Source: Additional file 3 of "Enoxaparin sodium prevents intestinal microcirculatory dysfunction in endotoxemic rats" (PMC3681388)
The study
The authors give anaesthetised male Wistar rats intravenous lipopolysaccharide (LPS, 15 mg/kg) to induce endotoxemia, with or without the anticoagulant enoxaparin, and examine small-vessel blood flow in the terminal ileum. A sham-operated group is the control.

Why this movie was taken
It is the mucosa example from the LPS group, without enoxaparin; companion movies show mucosa and muscle from the other groups. The ileum was brought out and cut open to expose the mucosa, then viewed with a sidestream dark-field video microscope, at 240 minutes after LPS. There is no dye: polarized green light is absorbed by hemoglobin, so vessels containing red blood cells look dark on a paler tissue background. Single grayscale panel with black side borders. Sequences were stored as 10 s recordings; the frame interval of this file is not stated. No scale bar or clock; small vessels are defined as under 20 µm.

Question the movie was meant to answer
Which small vessels are visible in the mucosa of an LPS-treated rat, and is blood in each one absent, intermittent, sluggish or continuous in its flow?

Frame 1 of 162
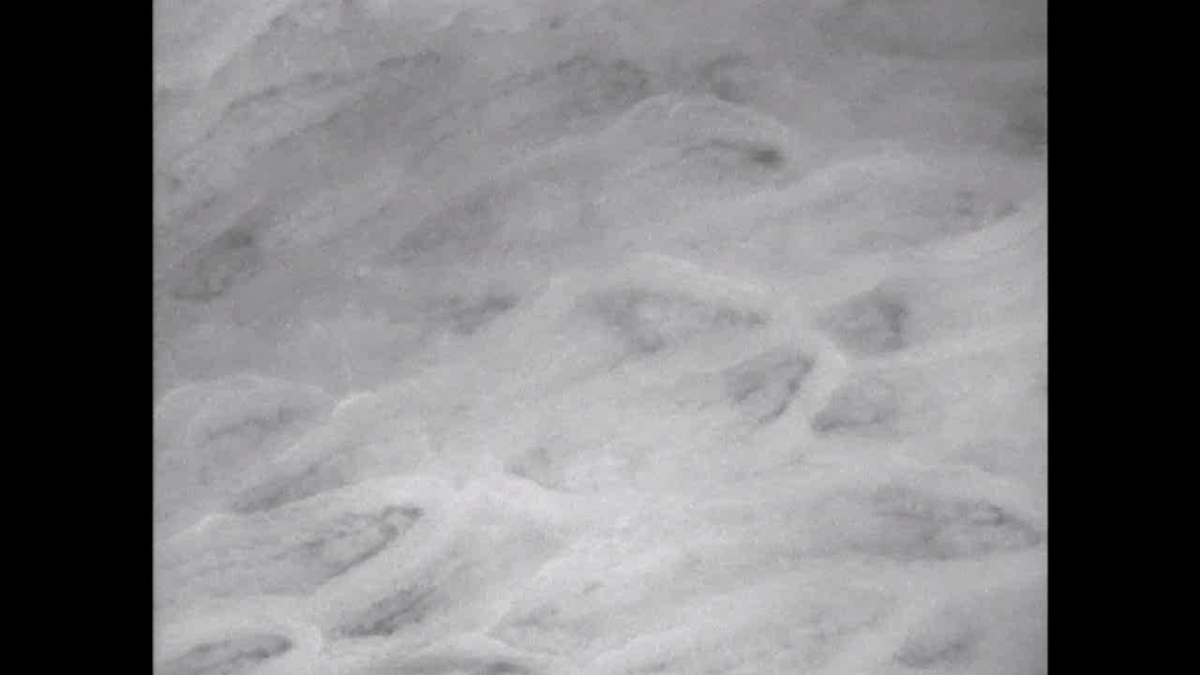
The villi of the terminal ileum lie folded over one another here, each a leaf of lamina propria wrapped in absorptive epithelium. The epithelium holds no hemoglobin and so forms the pale rims, while red cells in the capillaries beneath it darken the cores. In a healthy villus, an arteriole carries blood toward the tip and feeds a dense capillary net drained by a venule (PMC6053214), supplying oxygen to the epithelium and carrying off absorbed nutrients.

Four hours of endotoxemia threatens that supply. In other work, LPS acting through TLR4 lowers arterial pressure, makes endothelium sticky for leukocytes and induces tissue factor, so fibrin can obstruct capillaries; the enoxaparin groups test how much clotting contributes.

At this moment red cells fill the villi unevenly. Several cores show short dark arcs or partial loops, as in the cluster of three villi, where blood outlines one margin more strongly than the rest, and broad stretches between show almost no vessels. The faint areas may hold capillaries carrying plasma but few red cells, though vessels outside the focal plane would look the same. A dark vessel proves only that red cells are present; whether they are moving or stalled must come from later frames.

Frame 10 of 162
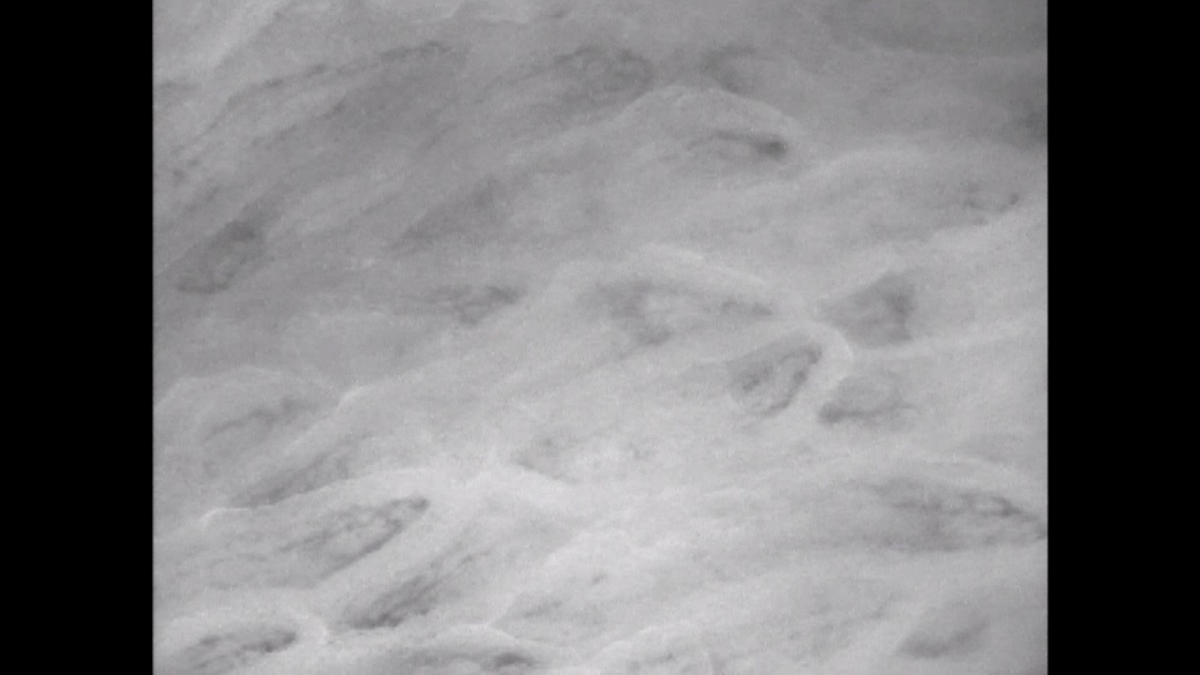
Red cells are moving through at least some villus capillaries. In the leaf-shaped villus at lower left, a pale plasma gap runs along the basal part of the upper limb toward the tip, covering most of that part in about ten frames. In the lower-left core of the cluster, a gap creeps more slowly along the lower part of the marginal limb, also toward the tip. The lower-right core's vessel shows the same tipward drift of its grain. Because the gaps advance relative to their own vessels, neither wall movement nor focus explains them, and these capillaries are not stalled.

The vessels themselves keep their courses, none empties, and the pale stretches do not fill. No direction can yet be read in the branched villus at the right edge.

At the last frame the villi and their vessels shift together in one step. That is movement of the gut wall or probe, perhaps from breathing or muscle contraction, and not blood flow.

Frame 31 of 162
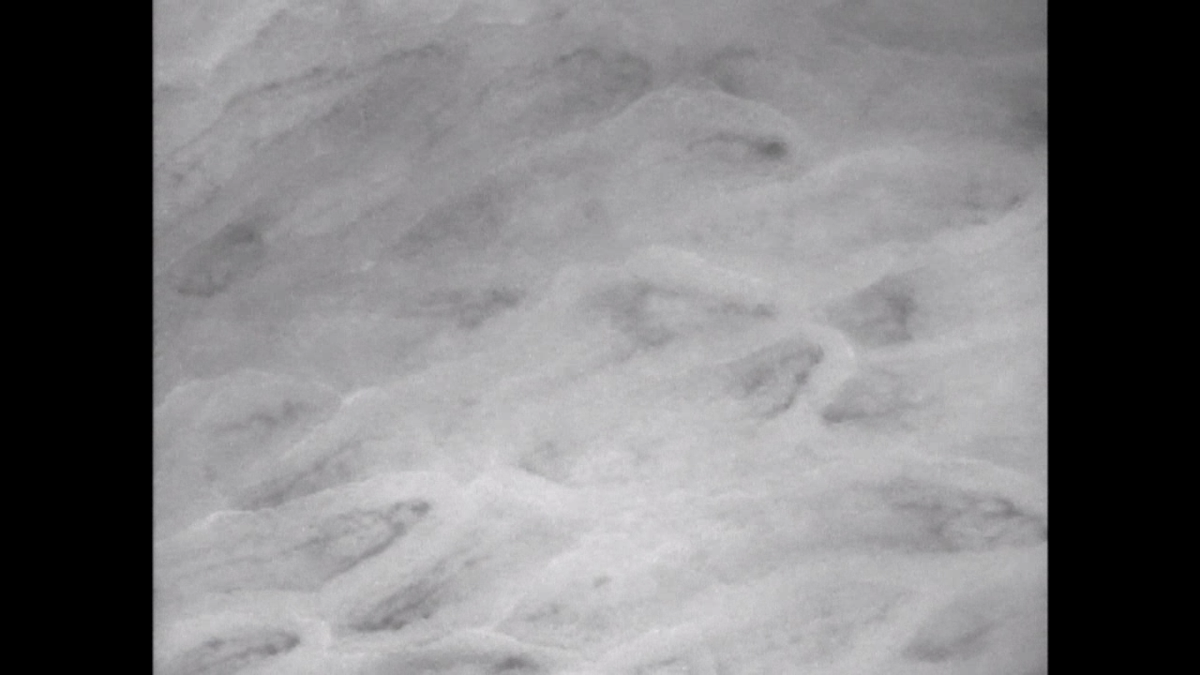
Red cells and plasma gaps creep through the leaf-shaped villus at lower left in two directions. In the basal part of its upper limb the grain moves toward the tip, more slowly than before. In the segment nearest the tip, dark clumps instead move slowly back from the tip. Opposed streams within one villus would fit a feeding limb and a returning one, although which is arteriolar cannot be read from this. In the cluster, one loop keeps its dark inner margin while its other limb fades, and no steady direction can be read there.

The gut wall makes a brief excursion of its own. The villi, having begun to shift at frame 10, stay displaced for a few frames and then return together by frame 18, rims and vessels alike. The quick out-and-back followed by a long quiet period looks like a breath, though a muscle contraction could do the same.

The pale stretches gain no lasting vessels. Slow flow through a single capillary would be hard to see there, so they may be poorly perfused or simply out of focus.

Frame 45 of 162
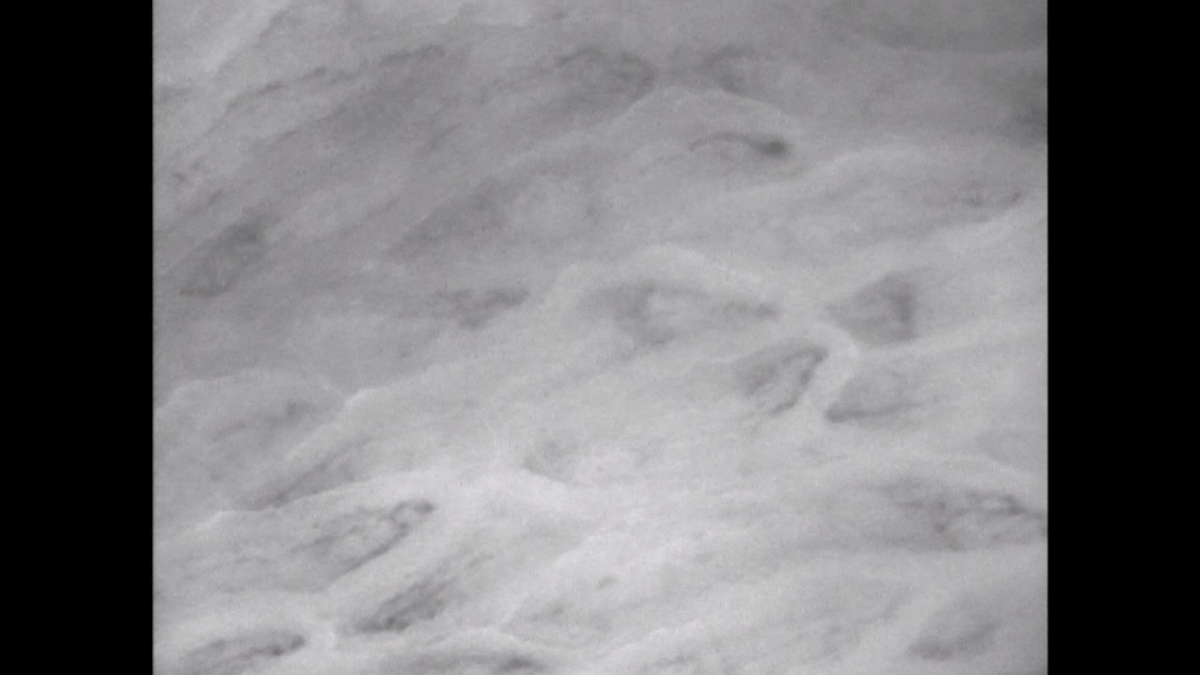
Slow flow continues in some villus capillaries while none visibly empties or newly fills. In the leaf-shaped villus, red cells still move toward the tip along the basal part of the upper limb and creep back from the tip in the segment beyond. In the villus above the cluster, the grain along the arc also drifts toward the dark spot, so blood is reaching that spot rather than standing in the vessel behind it. The cluster's vessels stay dark, but no steady advance can be read in them over this interval.

The gut wall makes a second excursion. The villi shift together from frame 38, hold, and begin to return at frame 45, where the movement itself blurs fine detail. Changes of sharpness in single vessels at such moments should not be read as filling or draining.

Darkness does not report oxygen delivery: hemoglobin absorbs this green light whether or not it carries oxygen, so slow, depleted blood could look just as dark. The pale stretches still gain no lasting vessels, and perfusion there remains unresolved.

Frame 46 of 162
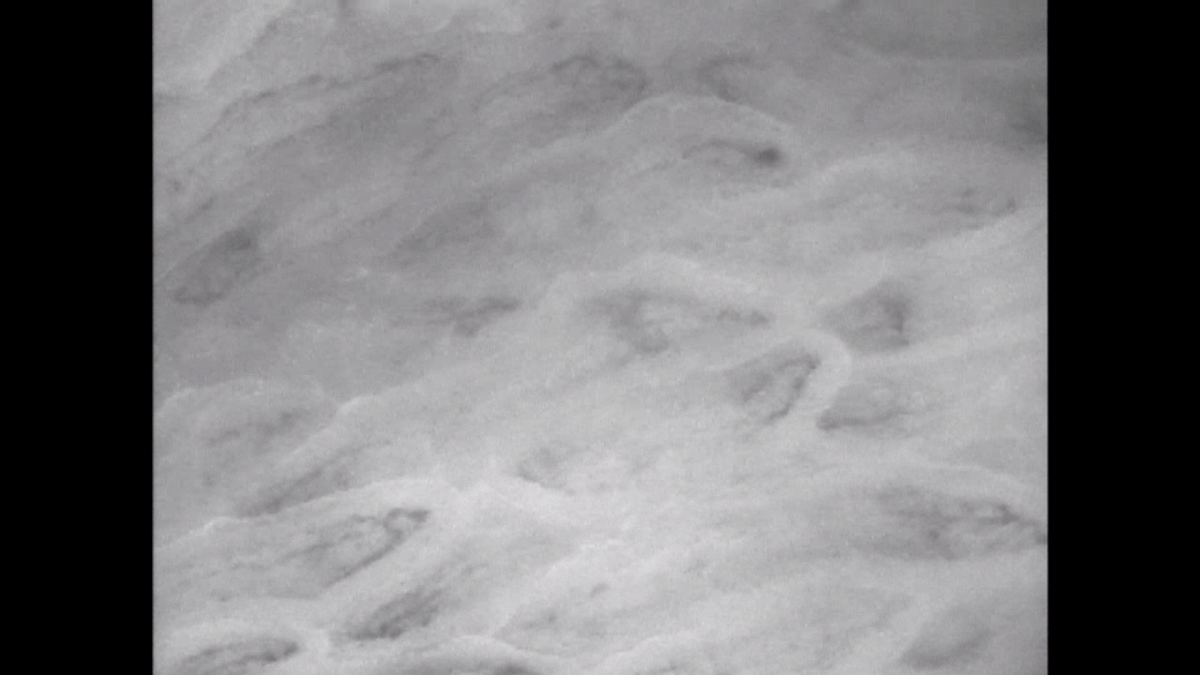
The gut wall completes its return in this single step, and the villus capillaries keep their red cells. The cluster of cores, the villus with the dark spot and the leaf-shaped villus at lower left all shift together by a similar amount, rims and vessels alike, so this is displacement of tissue or probe. The previous return ended 28 frames earlier and took the same direction, which suggests a repeating driver such as breathing; rhythmic smooth-muscle contraction remains possible.

Within the moving villi the same arcs and loops stay dark, and no red-cell clump or plasma gap visibly changes place relative to its own vessel wall. That is expected even with blood flowing: at the slow pace seen in these capillaries, red cells advance only a small fraction of a limb in one frame. The lack of visible flow in this step therefore does not show stasis.

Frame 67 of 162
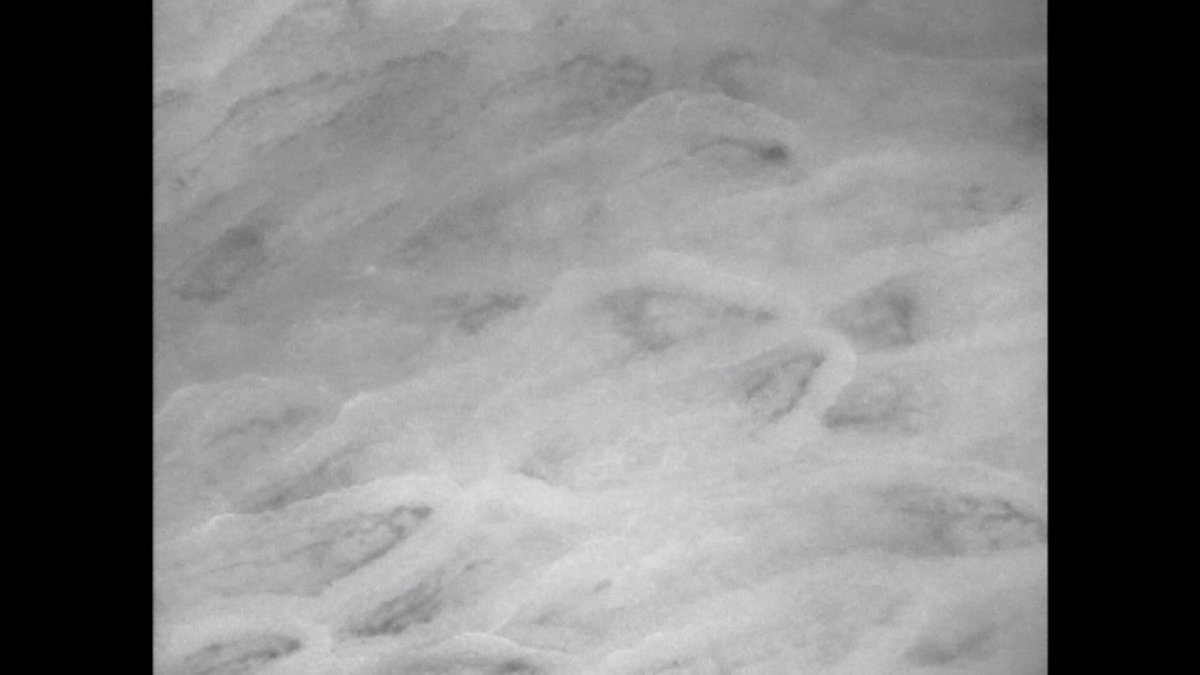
Red cells travel toward the tips of several villi in this interval. In the leaf-shaped villus at lower left, a pale plasma gap enters the basal end of the upper limb at about frame 55 and moves over half of that basal stretch by frame 67. In the cluster, the grain of the lower-left core's marginal limb and of the lower-right core's vessel drifts tipward more slowly. In the leaf-shaped villus, the lower limb carries its red cells the other way, from near the tip toward the base, as expected if it drains what the upper limb brings. In the villus above the cluster, blood continues to move toward the dark spot.

The tip of the leaf-shaped villus reads as one darker segment by the end, and the small loop in the pale stretch loses most of its outline. No moving gap accounts for the loop's loss, so focus may explain it.

None of the main loops empties, so the flow here is slow but not stop-and-empty. The gut wall shifts outward again at frame 66, and the pale stretches recruit no lasting vessels.

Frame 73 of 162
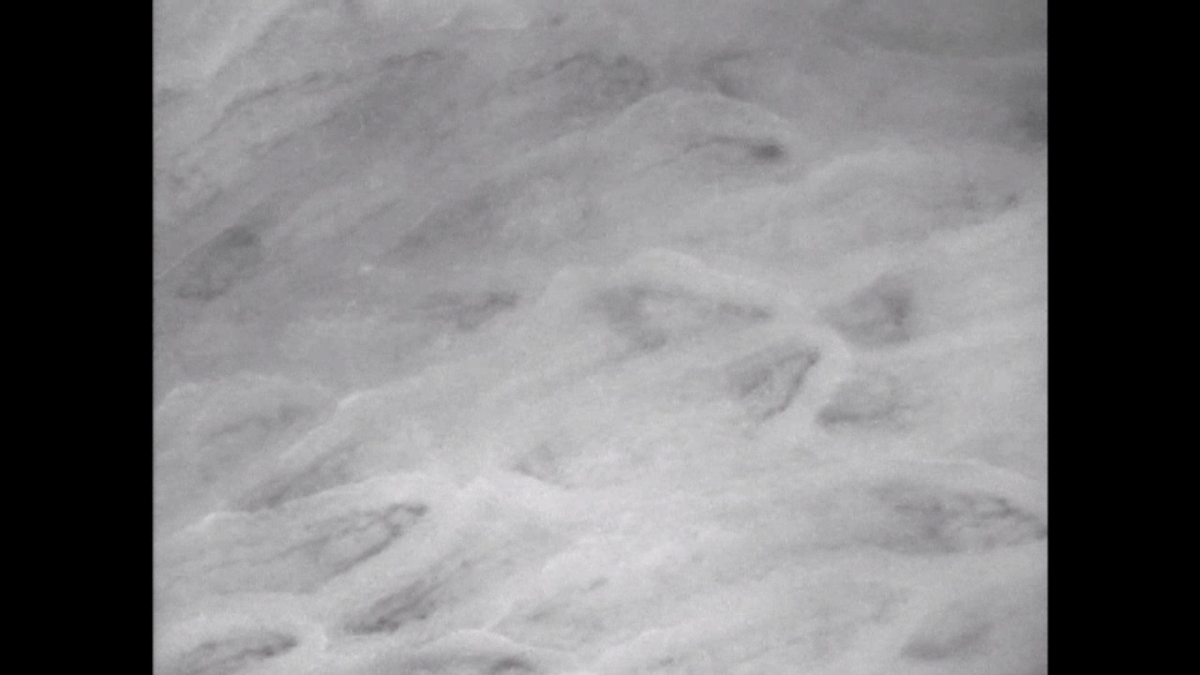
The villus capillaries hold their red cells while the gut wall completes its outward shift and starts back, and no vessel clearly empties, fills or reverses. In the cluster, the vessel along the margin of the lower-left core and the one running inward from the tip of the lower-right core keep their courses, and the branched vessels of the villus at the right edge keep the same forks. The arc leading to the dark spot pales in its middle while the spot stays dark. The lower-right core's vessel also softens as the whole wall moves, so tissue leaving focus explains this better than red cells draining away.

Six frames are too few to follow cells reliably at the slow pace already seen in these vessels, so the absence of a trackable gap now does not mean that flow has stopped. The pale stretches still gain no lasting vessels.

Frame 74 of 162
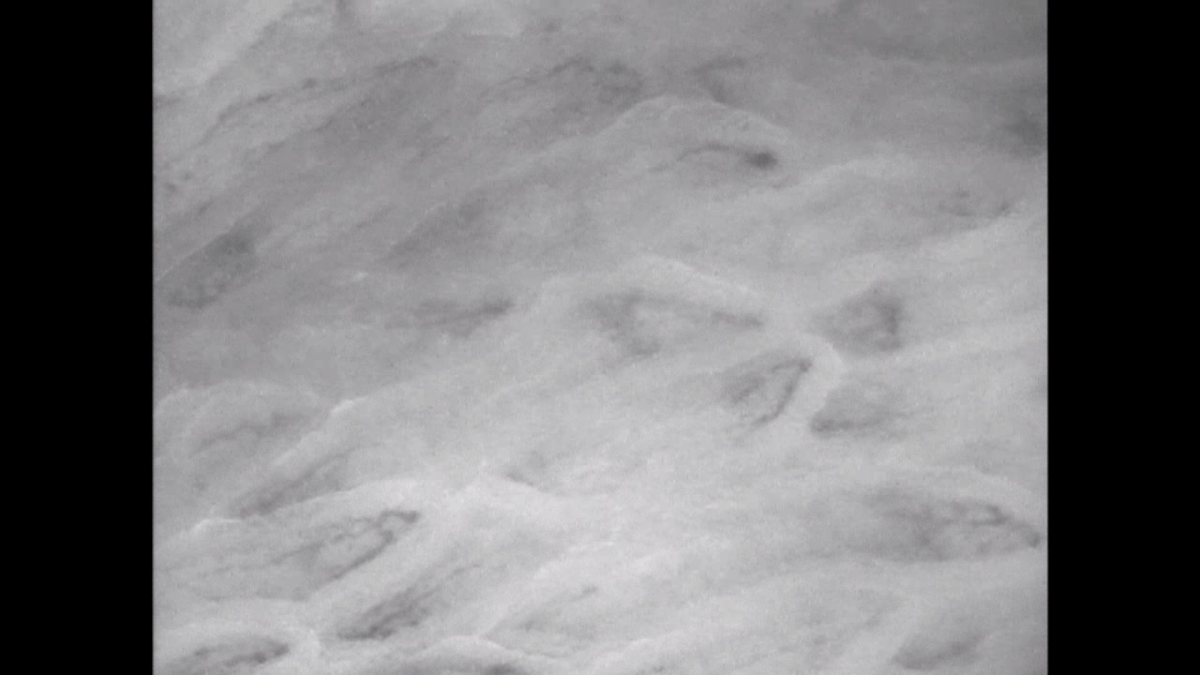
The gut wall slides again in this single step and carries the villus capillaries with it, still filled with red cells. The cluster, the villus with the dark spot, the leaf-shaped villus at lower left and the branched villus at the right edge all move the same way by similar amounts, so no flow within vessels needs to be invoked.

The arc leading to the dark spot, which had paled in its middle, is dark again. At the same moment the branched villus shows a crisper small loop, and several epithelial rims sharpen. Epithelium contains no hemoglobin, so refilling with red cells cannot sharpen its edges. Tissue returning to focus explains both, and supports reading the earlier paling as defocus rather than drainage.

No red-cell clump or plasma gap can be followed along its own vessel. If the file spans 10 s, one step of about 60 ms cannot tell stalled blood from flowing blood, and the pale stretches still gain no clear vessels.

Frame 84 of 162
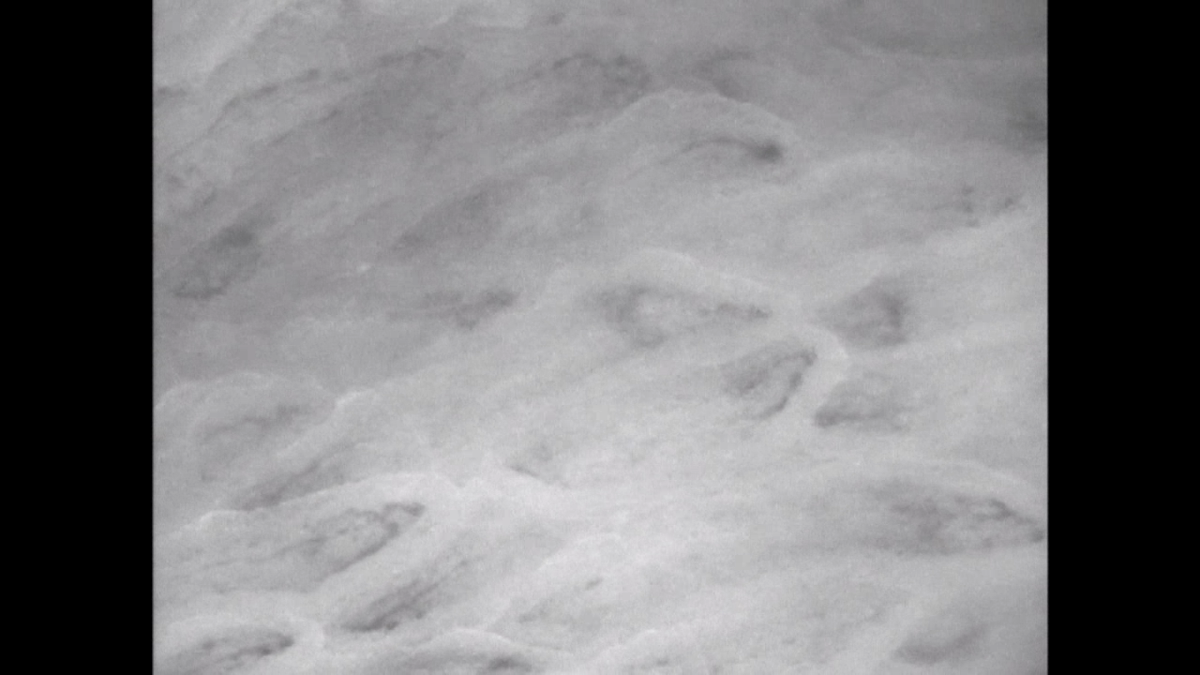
Red cells advance steadily along the marginal limb in the lower-left core of the cluster. A pale plasma gap, followed by a dark clump, enters the limb's lower end and moves toward the tip, covering about a third of the limb in roughly ten frames. That is why the darkest stretch of the limb differs from moment to moment: clumps and gaps are passing. A darker bead near mid-limb stays where it is throughout, so it is probably a bend, a junction or a place where vessels overlap rather than a travelling clump. In the leaf-shaped villus at lower left, blood again moves toward the tip along the basal part of the upper limb, and faster than in the cluster.

The arc to the dark spot stays dark. The branched villus at the right edge loses its crisp small loop as the wall drifts, and no direction can be assigned there, so focus remains the likelier cause of that change.

The cells move slowly but without a halt, and no vessel empties. The pale stretches still gain no lasting vessels.

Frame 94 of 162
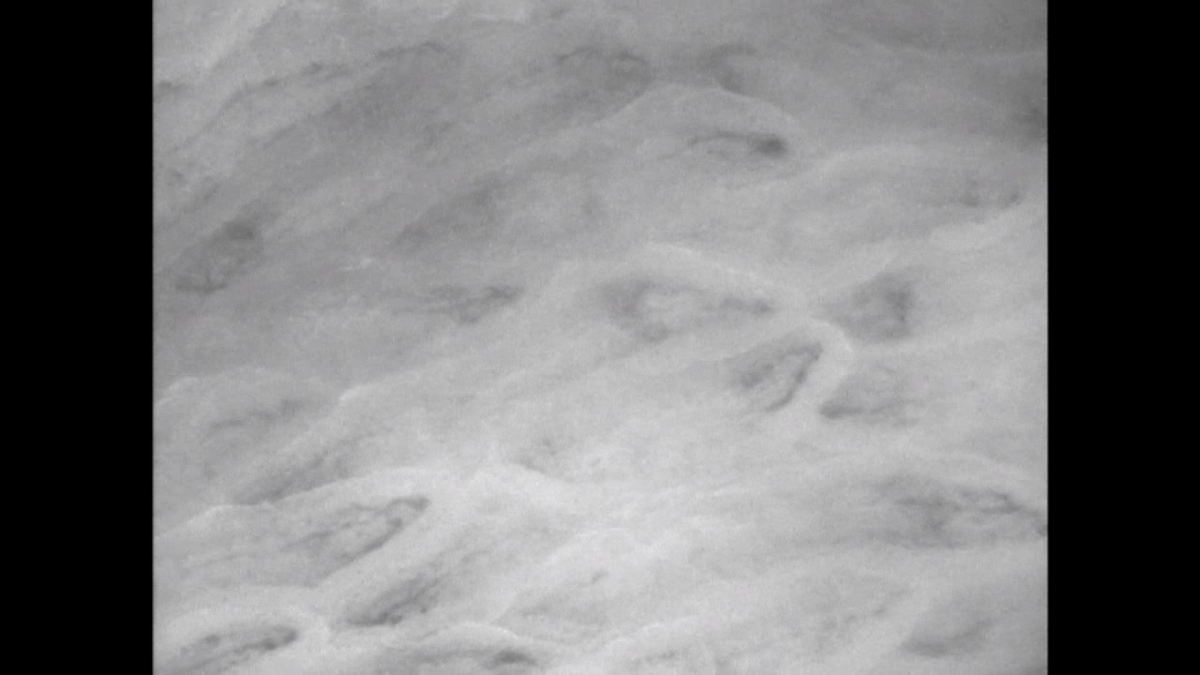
Blood keeps creeping toward the tips in several villi. In the lower-right core of the cluster, clumps and pale gaps drift along the vessel toward its dark tip. In the leaf-shaped villus at lower left, a dark clump runs along the basal part of the upper limb toward the tip. In the villus above the cluster, the grain of the arc moves toward the dark spot. In the lower-left core the limb along the margin goes from a few dark beads to a more continuous line, which red cells closing up behind the gap that has just passed could produce, although no moving gap can be followed in it now.

The lower-right core's vessel pales along its length, the small loop in the pale stretch blurs, and the forks of the branched villus at the right edge soften. Plasma gaps may contribute in the lower-right core, where they are seen to pass; elsewhere villi shifting in focus are a sufficient cause, as the gut wall steps outward again at frame 94.

None of the main loops has emptied so far. The picture there is slow, continuous flow rather than stasis.

